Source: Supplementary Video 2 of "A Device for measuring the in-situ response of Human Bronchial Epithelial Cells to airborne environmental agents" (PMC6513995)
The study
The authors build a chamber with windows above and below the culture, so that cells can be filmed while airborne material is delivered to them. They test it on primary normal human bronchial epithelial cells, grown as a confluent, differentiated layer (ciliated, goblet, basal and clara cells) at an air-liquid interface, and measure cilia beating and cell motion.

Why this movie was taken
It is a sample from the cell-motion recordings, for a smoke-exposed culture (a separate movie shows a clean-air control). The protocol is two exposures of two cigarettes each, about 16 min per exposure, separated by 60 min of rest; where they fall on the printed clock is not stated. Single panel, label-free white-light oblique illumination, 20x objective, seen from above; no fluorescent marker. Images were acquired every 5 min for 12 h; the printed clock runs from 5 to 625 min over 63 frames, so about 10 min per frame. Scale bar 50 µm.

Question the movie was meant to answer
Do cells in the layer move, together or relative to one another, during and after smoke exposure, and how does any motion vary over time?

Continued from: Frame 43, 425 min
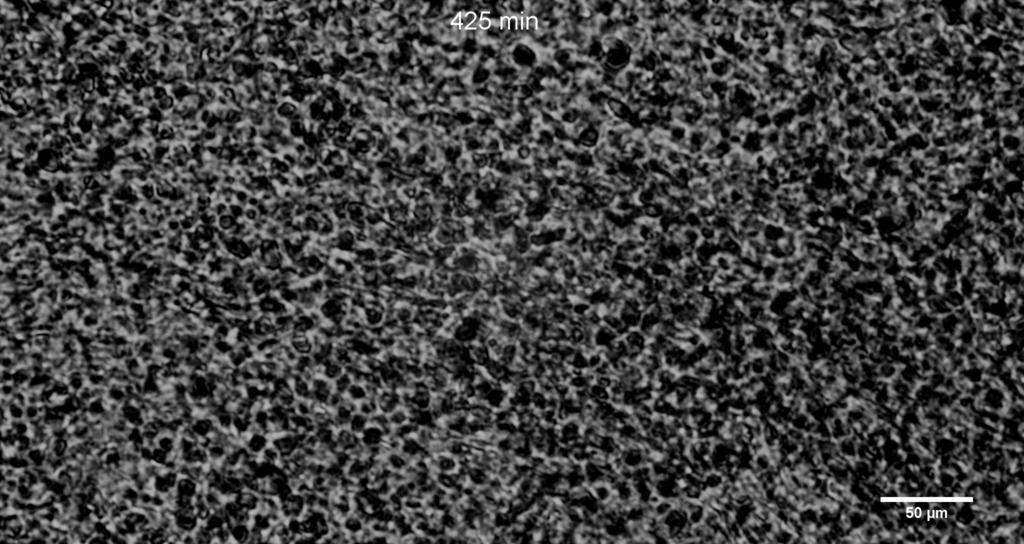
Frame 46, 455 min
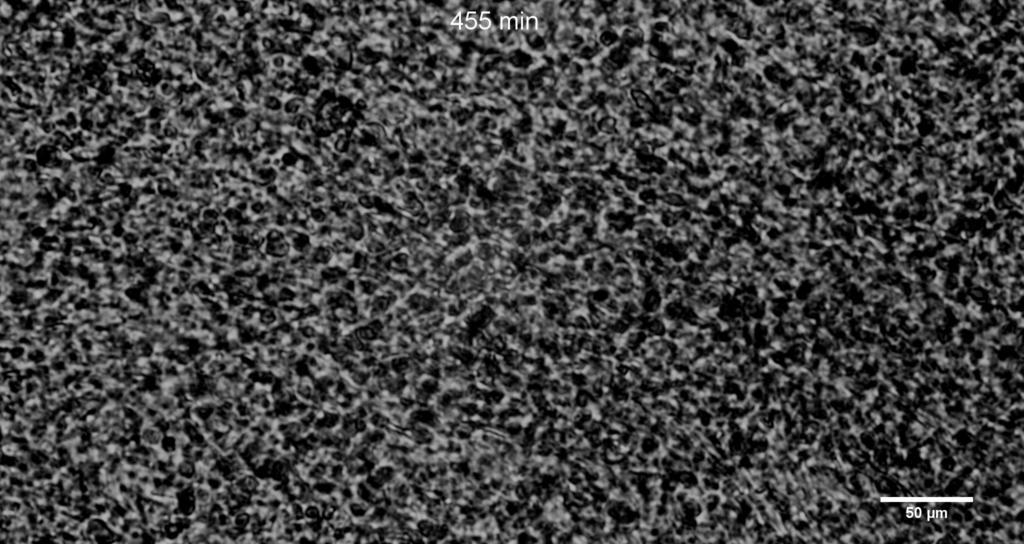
The trailing edge of the sheet comes close to a stop while the leading side keeps migrating. Cells at the rear move at about 0.18 µm/min on average and are nearly still in places, whereas the middle moves at about 0.36 and the leading side at 0.40. The outlined oval in the upper part and the compact profile just past the centre, at 0.4–0.45 µm/min, belong to the fast part.

In the lowest part of the trailing side, a few regions turn away from the common heading and begin to move backward. This is the first loss of shared direction since the early stall. Tension built up between a slowing rear and an advancing front could be pulling on those cells, or they may have lost their grip on the support; the frames cannot separate these.

Two dark spots toward the rear hardly move and match the fixed layer below. The large dark profiles of 425 min lose their crisp outlines by 435 min, which weakens the suggestion of lasting swelling or rounding. No gap opens, and nothing identifies a smoke response.

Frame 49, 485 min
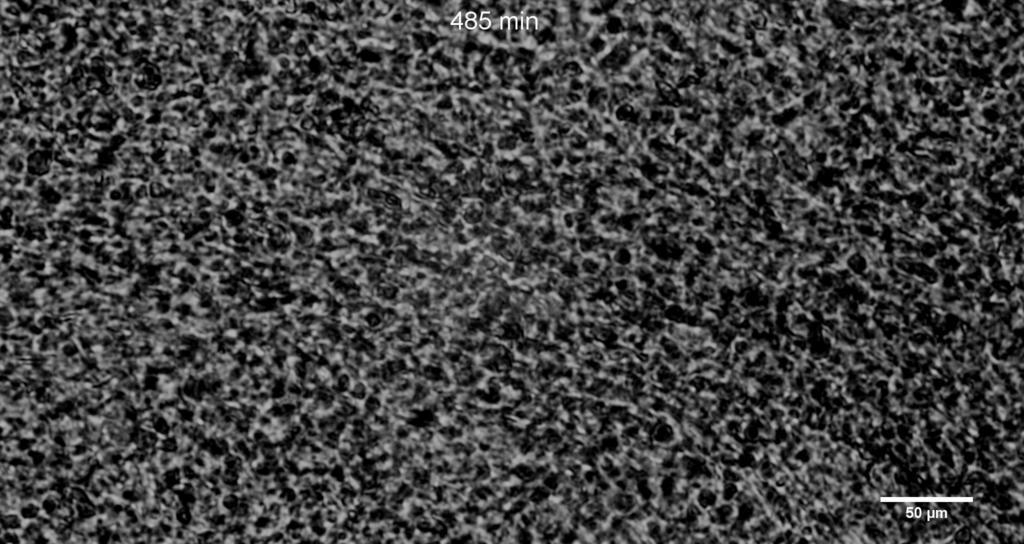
Part of the trailing side now reverses while the rest of the sheet flows on. A zone within the rear third, covering nearly a tenth of the visible layer, moves backward, away from the leading side, at about 0.2–0.3 µm/min. The leading side still advances at about 0.43 µm/min and the middle at about 0.3. The outlined oval in the upper part, at roughly 0.4 µm/min in fairly even steps, belongs to the advancing tissue.

Because cells in front of this zone go forward and those within it go backward, the tissue between them is pulled along the flow. Junctions appear to hold, since no gap opens. A contracting group at the rear could draw its neighbours back, or stretched tissue could recoil when traction fails; neither force is visible here.

Several compact dark spots stay within 1–2 µm of where they were. They belong with the fixed layer under the cells, probably marks on the support, and serve as a reference showing that both advancing and reversing cells really move. Nothing identifies a smoke response.

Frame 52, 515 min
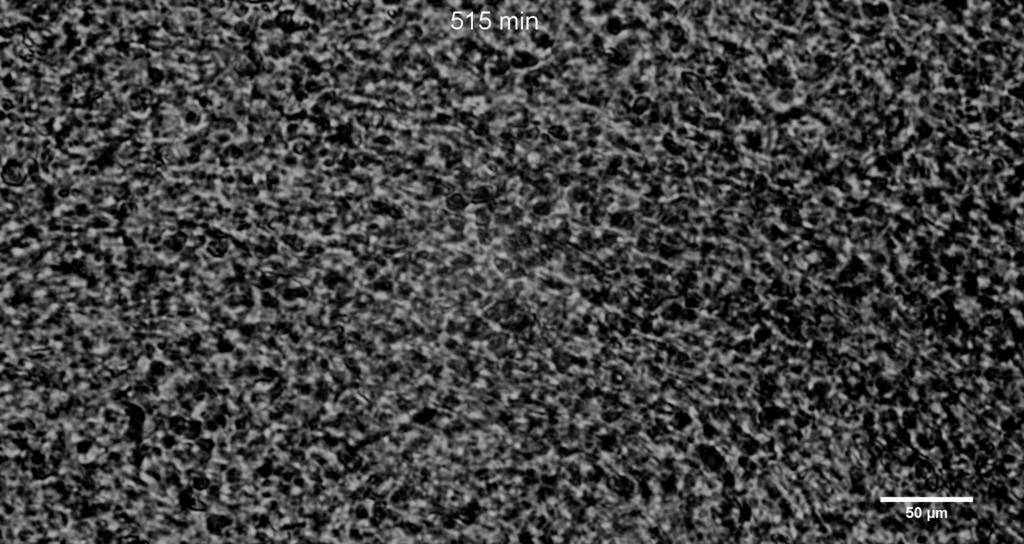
The reversal grows into the main event of this interval. Cells over 15%, then 21–24%, of the trackable layer, mostly in the trailing third and reaching toward the centre, move backward, and their pace climbs from about 0.37 to 0.6 µm/min. The leading side keeps its old heading at about 0.45 µm/min. The boundary is gradual: just behind the centre, cells slow to a halt and then turn back.

Motion in the reversed zone also converges from its flanks, so this tissue draws together toward the rear while the middle stretches along the flow and narrows across it. A contracting or recoiling region held to its neighbours by junctions would behave this way, though tissue moving out of the plane is also possible. Two adjoining ring-like profiles nearer the centre that hardly move by 515 min fit cells close to the turning line, and a small refractile profile drifting backward fits the reversal.

Outlines soften on the trailing side, probably through cell shape, surface liquid or focus. No gap opens, and nothing dates a smoke response.

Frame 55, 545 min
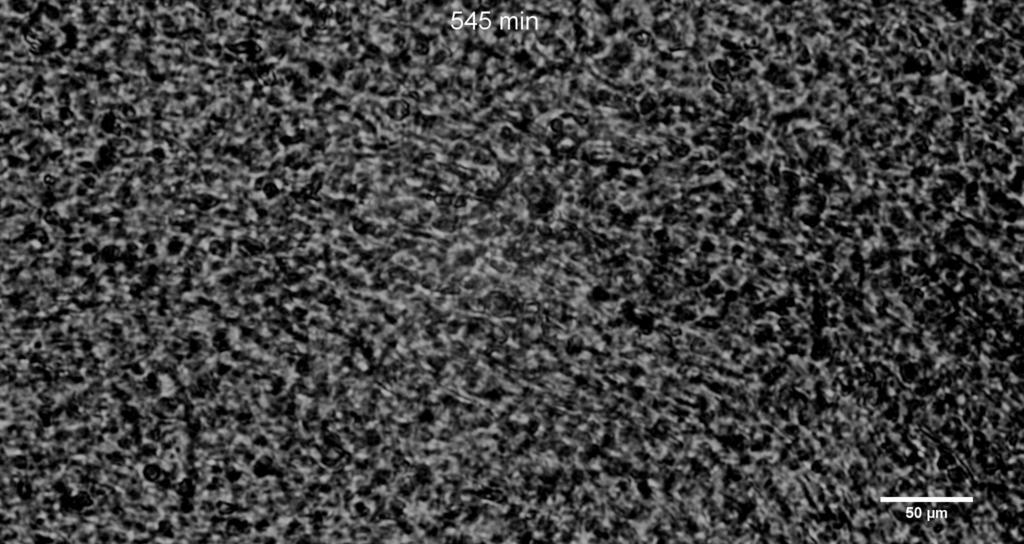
The sheet is moving in two opposite directions at once. About a fifth of the trackable layer, in the trailing half and now reaching the centre, moves backward at about 0.55–0.7 µm/min, the fastest motion so far. The leading side advances at about 0.46–0.5 µm/min. The reversed zone itself shifts toward the front, by some tens of micrometres in 30 min, while a strip at the far rear creeps forward again.

A zone of backward motion that travels through the tissue suggests a mechanical change passed from cell to cell, such as contraction or recoil relayed through junctions. The cell-scale frames do not show the force behind it. Between the two flows cells must lengthen or rearrange, yet no gap opens.

A large outlined profile in the upper part may advance about 16–18 µm, but it changes shape on the way. The dark profile just past the centre belongs to the fixed layer.

Short parallel profiles return around the centre by 535–545 min, where the tissue is being stretched along the flow. Stretched cells are therefore plausible, although focus or surface mucus could also produce them. Nothing identifies a smoke response.

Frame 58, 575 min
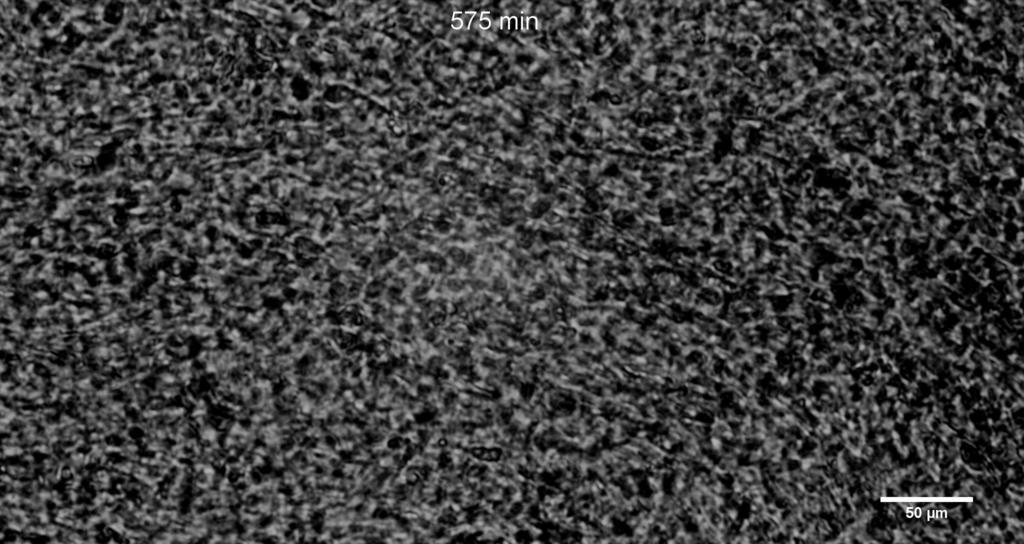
The reversal fades from view and the leading side keeps migrating. Backward motion, about 0.9 µm/min, is last detected between 545 and 555 min in a small area behind the centre. After that, cells in that area can no longer be matched reliably, so they may have slowed, turned or moved too far between images. A strip at the rear edge advances slowly again, at about 0.1–0.2 µm/min, and the leading side still covers about 0.4–0.45 µm/min on its earlier heading.

The return of forward motion behind the reversed zone would fit a passing mechanical disturbance better than lasting collapse of the rear tissue. A large ring with a dark centre seen toward the rear at 565 min has no clear match by 575 min, so it does not set a speed. The dark profile just past the centre and several other dark spots stay in place and are marks in the fixed layer.

Thin parallel streaks in the upper part now extend roughly 50 µm or more, several cell widths. That favours mucus strands or rows of aligned cells over single stretched cells. No gap opens, and nothing identifies a smoke response.

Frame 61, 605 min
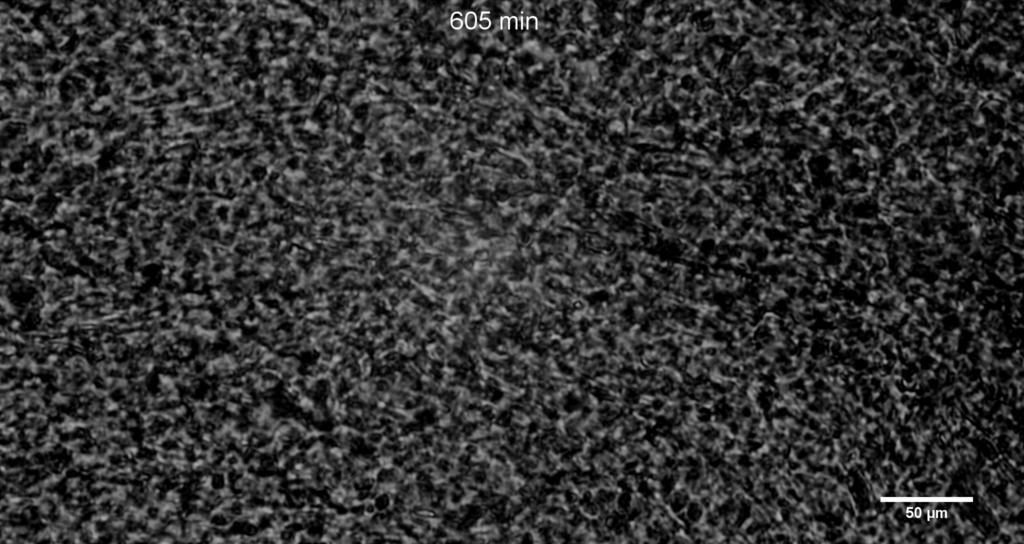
The leading side of the epithelium still migrates on its old heading at about 0.4–0.5 µm/min, so collective motion has not ended. Elsewhere the pattern is hard to follow: the trackable part of the layer shrinks from about 60% to 40%, and trailing and middle cells that can be matched mostly creep forward, the rear edge at about 0.1 µm/min or less. No backward zone is evident.

An outlined oval clear at 585 min has no secure match afterward. Cells moving about a diameter (5–10 µm) between images would be easily confused, so fast rearrangement could hide in the middle, but changing surface liquid, cell height or focus would look the same.

Elongated dark profiles behind the centre appear at 585 min, form a longer line by 595 min and are not recognisable at 605 min. A line several cell widths long that comes and goes this fast suits a mucus strand or fold of surface liquid better than stretched cells. The general dimming by 605 min may simply be illumination. No gap opens, and nothing identifies a smoke response.

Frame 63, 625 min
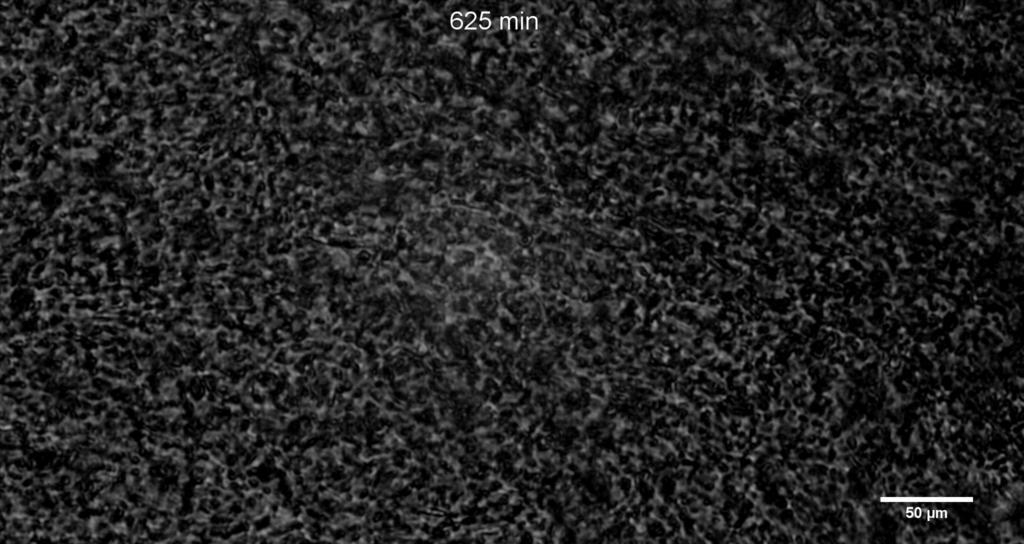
The epithelium ends the recording confluent, and its leading side is probably still migrating: the patches that can be followed there advance at about 0.4–0.5 µm/min on the long-standing heading. Only about a fifth to a third of the layer remains trackable as the picture dims, so the state of the rest is unknown. Compact dark spots stay put with the fixed layer beneath. The texture looks finer by 625 min, but dimming, focus or surface liquid could explain that, and it does not show that cells have shrunk. A dark streak about 35 µm long near the centre in the last image spans several cell widths, so mucus or a fold in surface liquid is likelier than one stretched cell.

Across the movie, the best-supported behaviour is collective flow of a whole junction-linked sheet: about 0.1 µm/min at first, a stall at 55–85 min, a rise to about 0.3 by 150 min and 0.4 by 325 min, then slowing of the trailing side and its reversal between about 455 and 555 min while the leading side moved on. With smoke timing unknown, none of these changes can be attributed to exposure.

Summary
The bronchial lining works as a sheet: basal cells anchor it, and junctions bind neighbours and link their actomyosin, so traction can pass between cells. Here the sheet stayed confluent at this resolution from 5 to 625 min, with no wound or free edge to prompt migration, yet it flowed as one body over more than 500 µm. Pace was about 0.10–0.13 µm/min until 45 min, then fell and lost direction at 55–85 min. It recovered to 0.19 by 115 min, reached about 0.3 by 150 min, and peaked near 0.4 at 315–335 min before settling to roughly 0.3–0.35. Until about 300 min the trailing side was fastest; around 315–335 min all parts were nearly equal; after about 395 min the trailing side slowed while the leading side held about 0.4. Between about 455 and 555 min part of the trailing tissue reversed, at speeds rising from 0.2 to about 0.9 µm/min, and this zone shifted toward the front. The leading side kept advancing at 0.4–0.5 µm/min, apparently to the end, although little of the dimming layer could still be followed.

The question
Yes, the cells move together. From 85 to about 395 min nearly all shared a heading, and speeds a few cell widths apart usually differed by only 0.03–0.05 µm/min. Stage drift is not the cause: a fixed texture under the cells moved only about 4 µm in 10 h, while the middle of the sheet moved over 100 µm. Parts of the sheet also move relative to one another, through smooth gradients at first and, at 455–555 min, through opposed flow in trailing and leading tissue. Exchange of individual neighbours was not shown. Motion varies over time as described above. In the paper's clean-air movie cells barely move (under about 0.03 µm/min by the same measure), which fits smoke-induced unjamming. But these are single cultures, the flow is already present at the first frame, and exposure times are unmarked, so cause remains open.

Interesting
1. A confluent layer flowed coherently without visible gaps. Airway cultures can unjam this way with junctions and barrier function intact after mechanical compression (PMC7542457), and irradiation also makes them migrate (PMC7026004). Confidence is high for the flow and low for mechanism or smoke as cause. Replicate cultures with marked exposure times, labelled nuclei and membranes, barrier measurements, and inhibition of myosin or E-cadherin would test it.

2. The trailing tissue slowed, then reversed and converged, and the reversed zone shifted forward before being lost after 555 min. A contraction or recoil relayed through junctions is my guess; tissue moving out of the plane is possible. Confidence is moderate to high for the reversal and low for its cause. Traction-force microscopy, laser cuts across the stretched zone and confocal stacks would separate these.

3. The stall at 55–85 min coincided with an abrupt change in cell appearance and a jump of under 1 µm in the support texture. A chamber disturbance, focus change or response to exposure could each explain it. Confidence is moderate for the slowing and low for cause. Logged smoke delivery, beads fixed to the support and autofocus, with sham exposures, would test it.

4. Thin parallel streaks came and went (365, 535–605, 625 min), some spanning several cell widths, later ones while the middle was being or had been stretched along the flow. Mucus strands, folds in surface liquid and rows of aligned cells all remain possible. Confidence is low. Mucin and membrane labels and a gentle apical wash would separate them.

